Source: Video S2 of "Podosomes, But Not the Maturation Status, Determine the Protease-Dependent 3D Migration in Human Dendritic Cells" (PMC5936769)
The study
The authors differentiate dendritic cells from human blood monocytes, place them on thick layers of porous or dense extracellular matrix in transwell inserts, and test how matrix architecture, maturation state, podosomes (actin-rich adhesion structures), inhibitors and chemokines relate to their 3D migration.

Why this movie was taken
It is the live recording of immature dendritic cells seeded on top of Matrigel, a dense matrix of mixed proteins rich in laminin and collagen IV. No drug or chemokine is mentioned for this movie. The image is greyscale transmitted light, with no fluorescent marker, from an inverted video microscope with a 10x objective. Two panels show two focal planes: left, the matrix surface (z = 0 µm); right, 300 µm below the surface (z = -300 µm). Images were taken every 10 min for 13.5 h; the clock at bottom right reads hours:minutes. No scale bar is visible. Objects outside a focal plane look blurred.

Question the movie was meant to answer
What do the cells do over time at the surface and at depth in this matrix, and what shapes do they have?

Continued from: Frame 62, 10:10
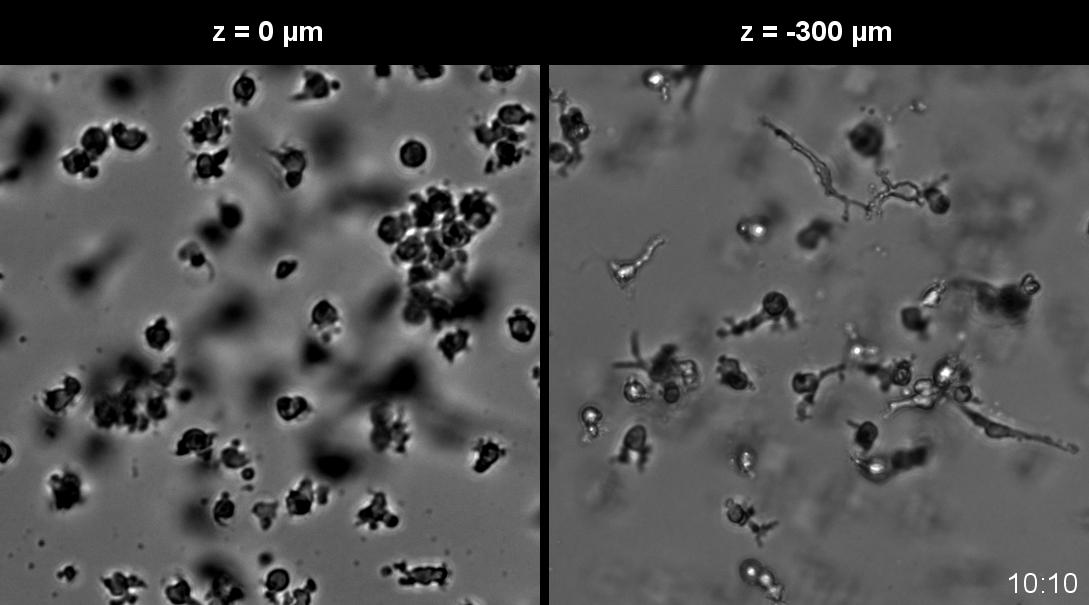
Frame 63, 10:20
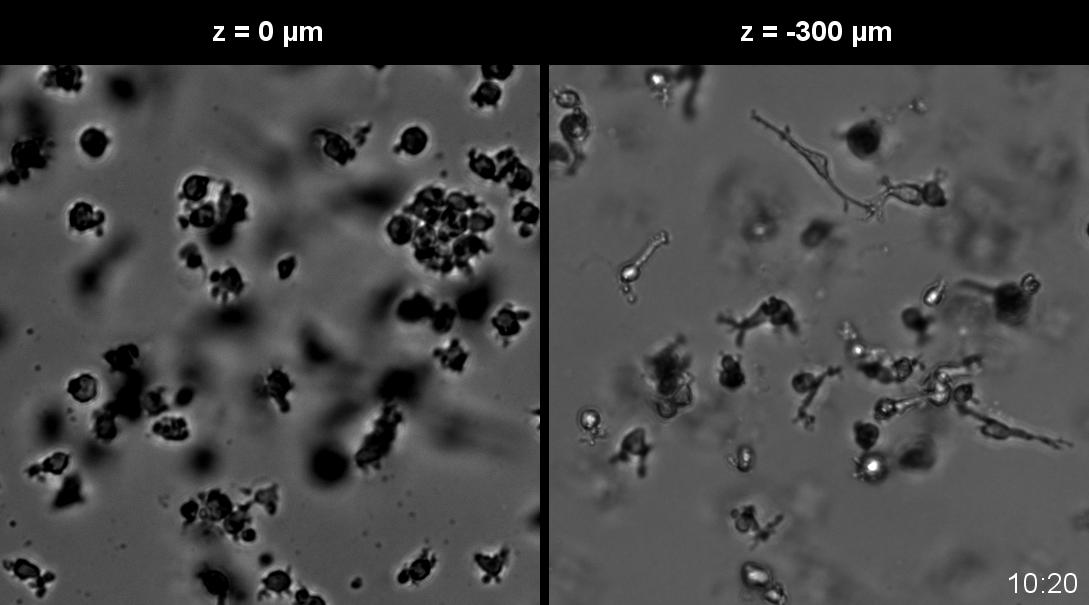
The dendritic cells deep in the Matrigel are mostly rearranging their grips rather than travelling. The small cell that had turned kept its process and put out a short one from the opposite end, so it has become two-ended without clearly advancing, probably because it now pulls against holds on both sides. The strand cell's advance has stopped: its body is almost in place, while its tip has forked and drawn back slightly. Its role as a front is therefore provisional. In the group beside it, one or more cells stretched into a long shape with a rounded end on one side and a new branched process on the other, although overlap hides which belongs to which.

On top, the cluster rounded into a compact ball within 10 min, which fits cells gripping each other more than the matrix. It left a few dark, defocused cells beside the embedded one. They may be starting to enter there, but descent is not shown.

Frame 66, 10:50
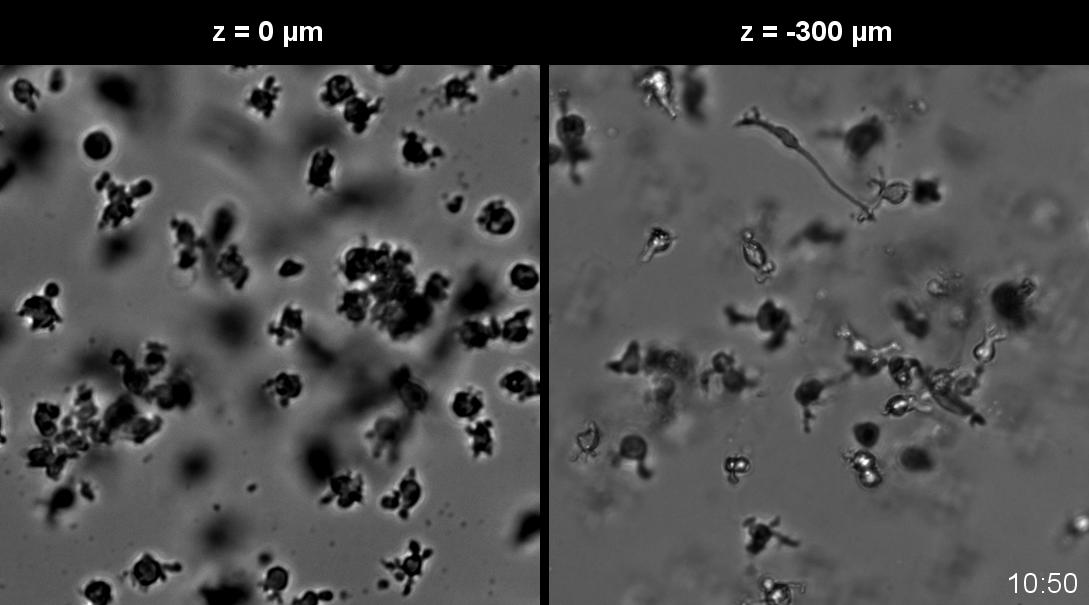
The dendritic cells deep in the Matrigel have released several stalled holds and relocated their bodies in short bursts. The small two-ended cell held both grips until 10:30, then slid nearly two cell diameters in 20 min into the site of its longer process and lost the rear one. One grip probably failed and actomyosin contraction pulled the body to the other.

In the long cell whose prong met a neighbour's, the body travelled along its own process toward the far tip, mostly by 10:30, while both ends stayed nearly fixed. That tip, which I called a rear anchor, can therefore also be a destination. The strand cell did the opposite: its body held until 10:30, slid back toward the group within 10 min while the tip drew in only slightly, and its long process then collapsed in the last 10 min, so its advance was not sustained.

A blurred cell also came into focus within 10 min, supporting movement between depths.

On top, the compact ball loosened, split and repacked. The dark cells beside the embedded one mostly dispersed or rejoined the cluster, so they were probably not entering.

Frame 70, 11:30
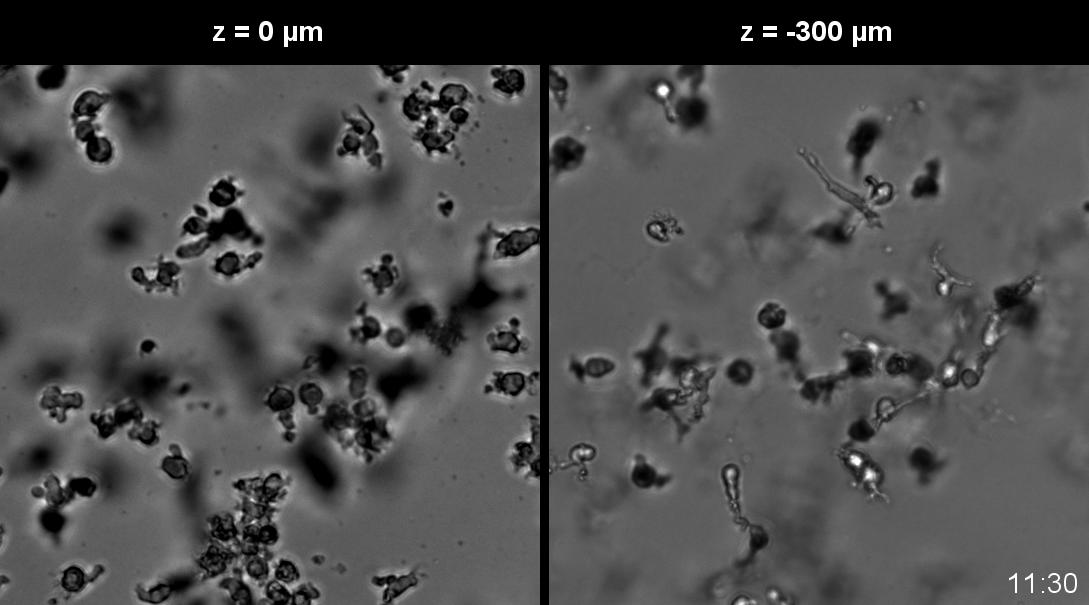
The dendritic cells deep in the Matrigel have now shown a nearly full mesenchymal-like cycle in one long two-ended cell. Its forked far end stayed almost in place while the body slid along the process toward it, mostly between 11:00 and 11:20. The opposite end held until 11:20, then was drawn in within 10 min. Actomyosin probably pulled the body toward the firmer grip until the rear hold failed, so the slow step is moving against the anchors and the fast one is release.

Other cells are still reaching. A small two-lobed cell first put out a short process, then became long and thin by 11:30; its end now meets a darker cell, at least in projection. Another came into focus and extended a branched process.

A dark, defocused cell between the planes has kept one long process for 30 min and gained side arms. Above it, lobed cells scattered and repacked into new clusters every 10 to 20 min, so lasting processes still belong to embedded cells.

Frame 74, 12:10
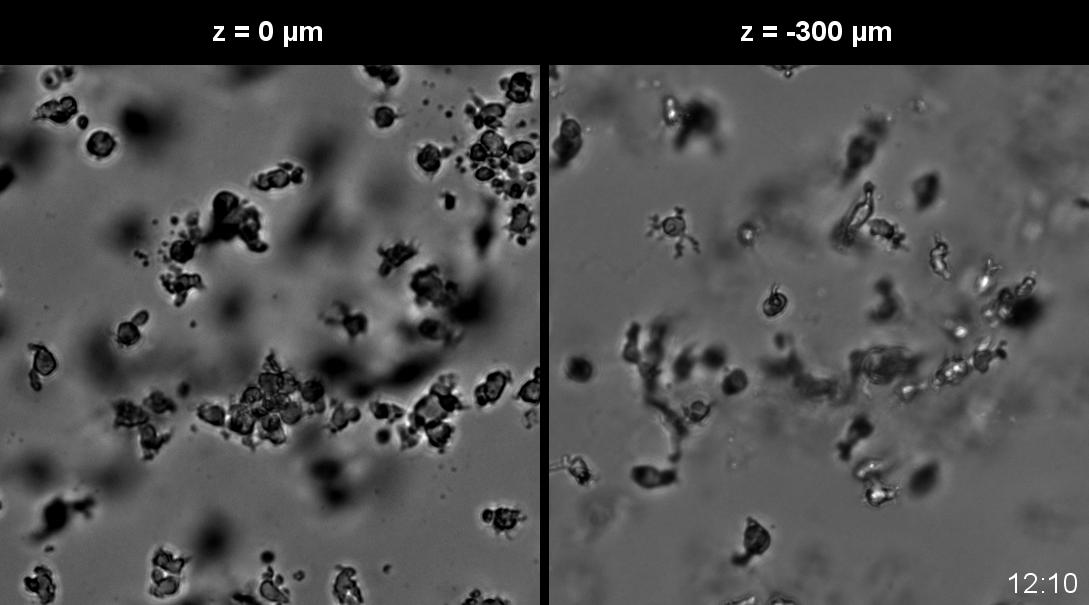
The dendritic cells deep in the Matrigel are again converting some reaches into travel and abandoning others, and the outcome probably depends on which grip holds. A small cell with a forked process kept its body almost still until 12:00. Its body then moved about one length into the site of that process within 10 min, as if actomyosin contraction had pulled it to a firm hold. A long thin cell instead collapsed by 11:40. By 11:50 a long process pointed in a new direction from the same cell pair, and it lasted through 12:10 as the two bodies drew apart. Another cell became a star with branched, knob-tipped arms while barely moving, which suggests probing without commitment to a front.

The bulb and dark body joined by a thin strand merged into one compact outline, so they may have been one stretched cell or two now overlapping.

On top, clusters still regroup within 10 min. Small round bodies surround one cell from 12:00, possibly blebs or fragments of a dying cell.

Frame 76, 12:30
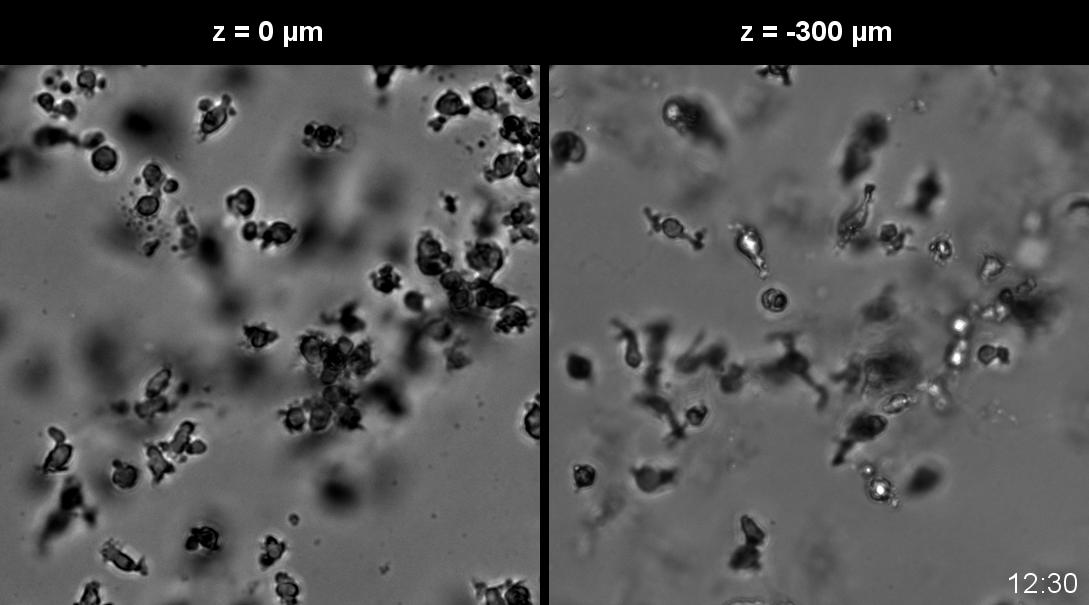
The dendritic cells deep in the Matrigel are choosing new axes and losing old holds. The star-shaped cell lost its side arms by 12:20 and is now a spindle with a forked, knobbed process at each end. Its body hardly moved, so probing has probably narrowed to two opposing holds rather than a single front. The dark body that had merged with the bulb shifted toward its short process, and a lobe with its own outline and sharper focus now bulges from the opposite side. This is more likely the second cell re-emerging than a lagging rear, so the merged outline probably held two overlapping cells.

Other cells let go: the long strand near the branched group disappeared within 10 min, and two branched cells became compact. A tiny bright spot sharpened into a tapered cell by 12:30; bright, blurred bodies lie above the plane, so this cell probably arrived from a shallower depth.

On top, the big cluster split by 12:20 and its cells repacked elsewhere. A dark cell with a sideways process stayed in place as a group passed beside it, which fits a matrix-held cell among weakly attached neighbours.

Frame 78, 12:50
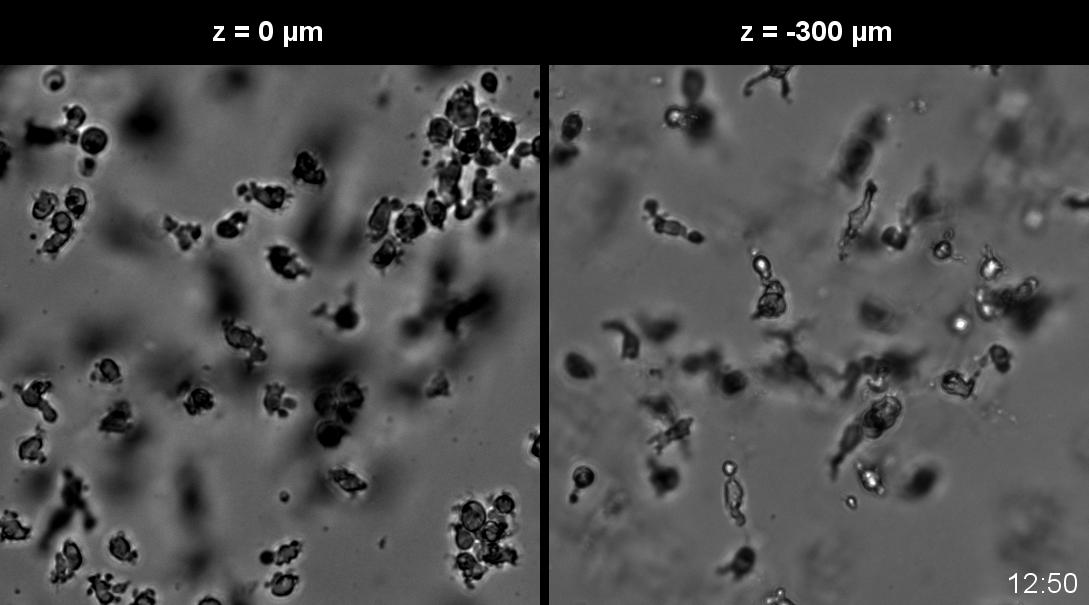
The dendritic cells deep in the Matrigel are again turning tapered or stretched shapes into short advances. The bright tapered cell crept toward its narrow end, about half a cell diameter in each 10 min, and drew in its rear end on the way. Its lobed neighbour meanwhile spread and put out a lobe toward it, and the two now meet, at least in projection. The taper was therefore probably a front, with actomyosin contraction pulling the rear up to a firm hold, but the meeting was made from both sides. Two overlapping cells below also separated within 10 min, the departing one stretching into a spindle. A third body slid away from its long process, which probably trails as a held tail, although an overlapping cell may contribute. The former star has replaced its forks with simpler knobs and barely travelled, so its two-ended hold is loosening without a clear winner.

Near the surface, the dark cell has kept its sideways process for 20 min. The suspected blebs or fragments have dispersed, so death is unconfirmed. Lobed cells repacked elsewhere within 10 min; a few darker ones remain at the old cluster site, possibly starting to enter, though similar cells dispersed before.

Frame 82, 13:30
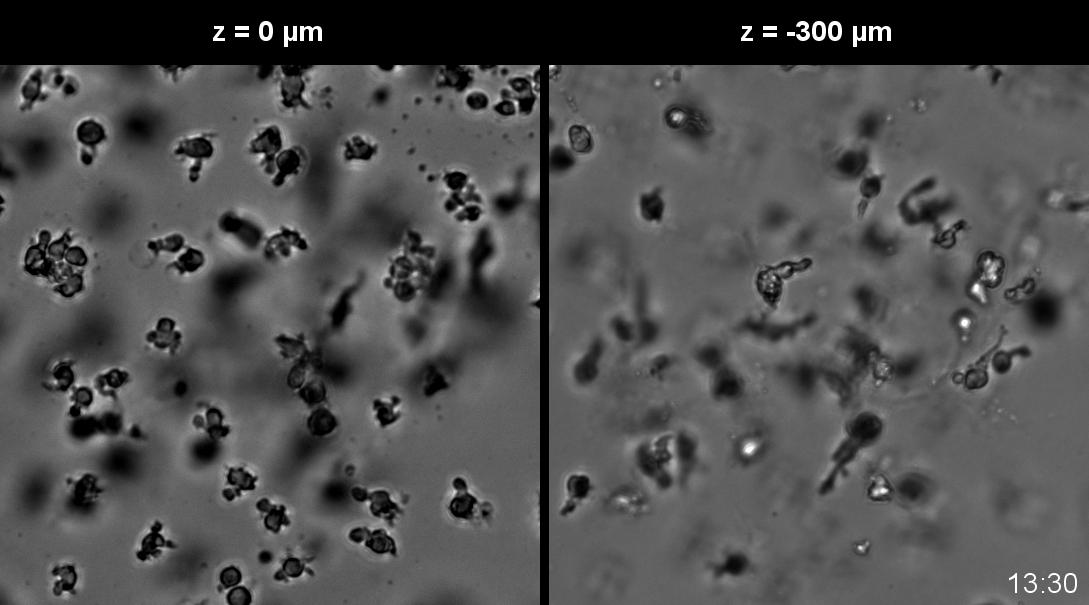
The dendritic cells deep in the Matrigel are resolving two-ended holds by pulling the body to one end, then releasing the other. The former star's body had moved to one end by 13:00, trailing a long thin process that disappeared between 13:20 and 13:30 as the cell became compact. Another spindle similarly shifted to one end, its thin tail shortening in the last 10 min. Actomyosin probably reeled in the tails once their grips failed, so the star's stalemate was temporary. The pair formed by the tapered cell has instead held a knobbed process since 13:10.

The dark cell near the surface lost its sideways process by 13:30 and stretched along another axis almost in place. Above, one large cluster had dispersed by 13:00 and the other spread into a loose band that thinned by 13:30, while two new groups packed elsewhere. The column at the old cluster site persisted but stays near focus, so entry remains unproven there.

Overall, a subset entered over hours and migrates slowly in a mesenchymal-like way, and many of the bodies at the 300 µm plane are now dark and defocused, so they have probably gone deeper still. Many other cells remain lobed and restless on top. Proteolysis and podosomes remain untested here.

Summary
Immature dendritic cells split into two populations. One stays on the Matrigel as lobed cells that cluster and disperse, often within 10 min, which fits weak adhesion with some passive drift. The other enters. At 00:00 a handful of dark, elongated cells probably already lie just below the surface, but no cell is in focus at 300 µm. A refractile streak appears there beneath one of these sites from about 02:30, and small bright bodies sharpen from about 03:40. Between about 04:10 and 05:40 the cover of in-focus surface cells falls by roughly a third, and by 06:30 it is about half its starting value. By 06:20 crisp, branched cells show that deep entry is real. From about 08:30 more bodies at 300 µm become dark and defocused, meaning that they have passed deeper.

Deep cells then disperse singly and explore by trial and error. They extend a process, hold it for tens of minutes, then either withdraw it or shift the body about one length toward it. The clearest cycle runs from 11:00 to 11:30: the body slides toward a stationary forked end and the rear is then drawn in. Actomyosin pulling against unequal grips would explain this. Some cells reverse or stall, so a long process does not fix the front. By 13:30 cells occupy many depths, while many remain on top.

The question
The movie answers this clearly for location and shape, but only partly for mechanism. At the surface, cells remain compact with short, changing lobes and regroup throughout (00:00 to 13:30). At depth, cells are absent at 00:00, convincing by 06:20 and widespread by 09:10, when some are already below 300 µm. They alternate between spindle, forked, star-like and compact shapes, with long processes (06:20, 09:10, 11:30). Immature dendritic cells can therefore infiltrate this dense matrix in a slow, mesenchymal-like way; a z-series from the same study shows such cells well beyond 300 µm after 24 h. Two planes do not allow descent to be tracked or the entering fraction to be measured. Shape alone does not settle the mode: monocytes in dense collagen can move by a lobular, Rho-dependent mode (PMC4848558), and podosomes, proteolysis and contractility are not shown here. This movie has no mature-cell or porous-matrix comparison.

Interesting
1. Entry is clustered: files form beneath a few sites, then cells disperse. Pioneers may open paths that followers reuse, or the gel may have weak spots. Confidence is moderate for shared sites and low for tunnels. Test with labelled matrix, 3D tracking, protease inhibitors and a second batch of cells seeded later.

2. Processes can change role: a strand trailed at 09:10, led at 10:00, then collapsed by 10:50. Direction may depend on which grip holds rather than on fixed polarity. Confidence is moderate, since overlap confuses some cells. Test with actin and myosin reporters, traction imaging and laser cutting of one process.

3. Bodies in focus at 300 µm by about 05:00 to 06:20 imply a descent of roughly 0.8 to 1 µm/min, if cells started at the surface at 00:00. The true rate would be lower for cells that had already sunk in. Even so, it needs steady progress, unlike the stalls and reversals seen in plane, so early descent may be more persistent or guided. Confidence is low, because starting depths and true focal depth are uncertain. Test with calibrated z-stacks from seeding, with and without a gradient across the gel.

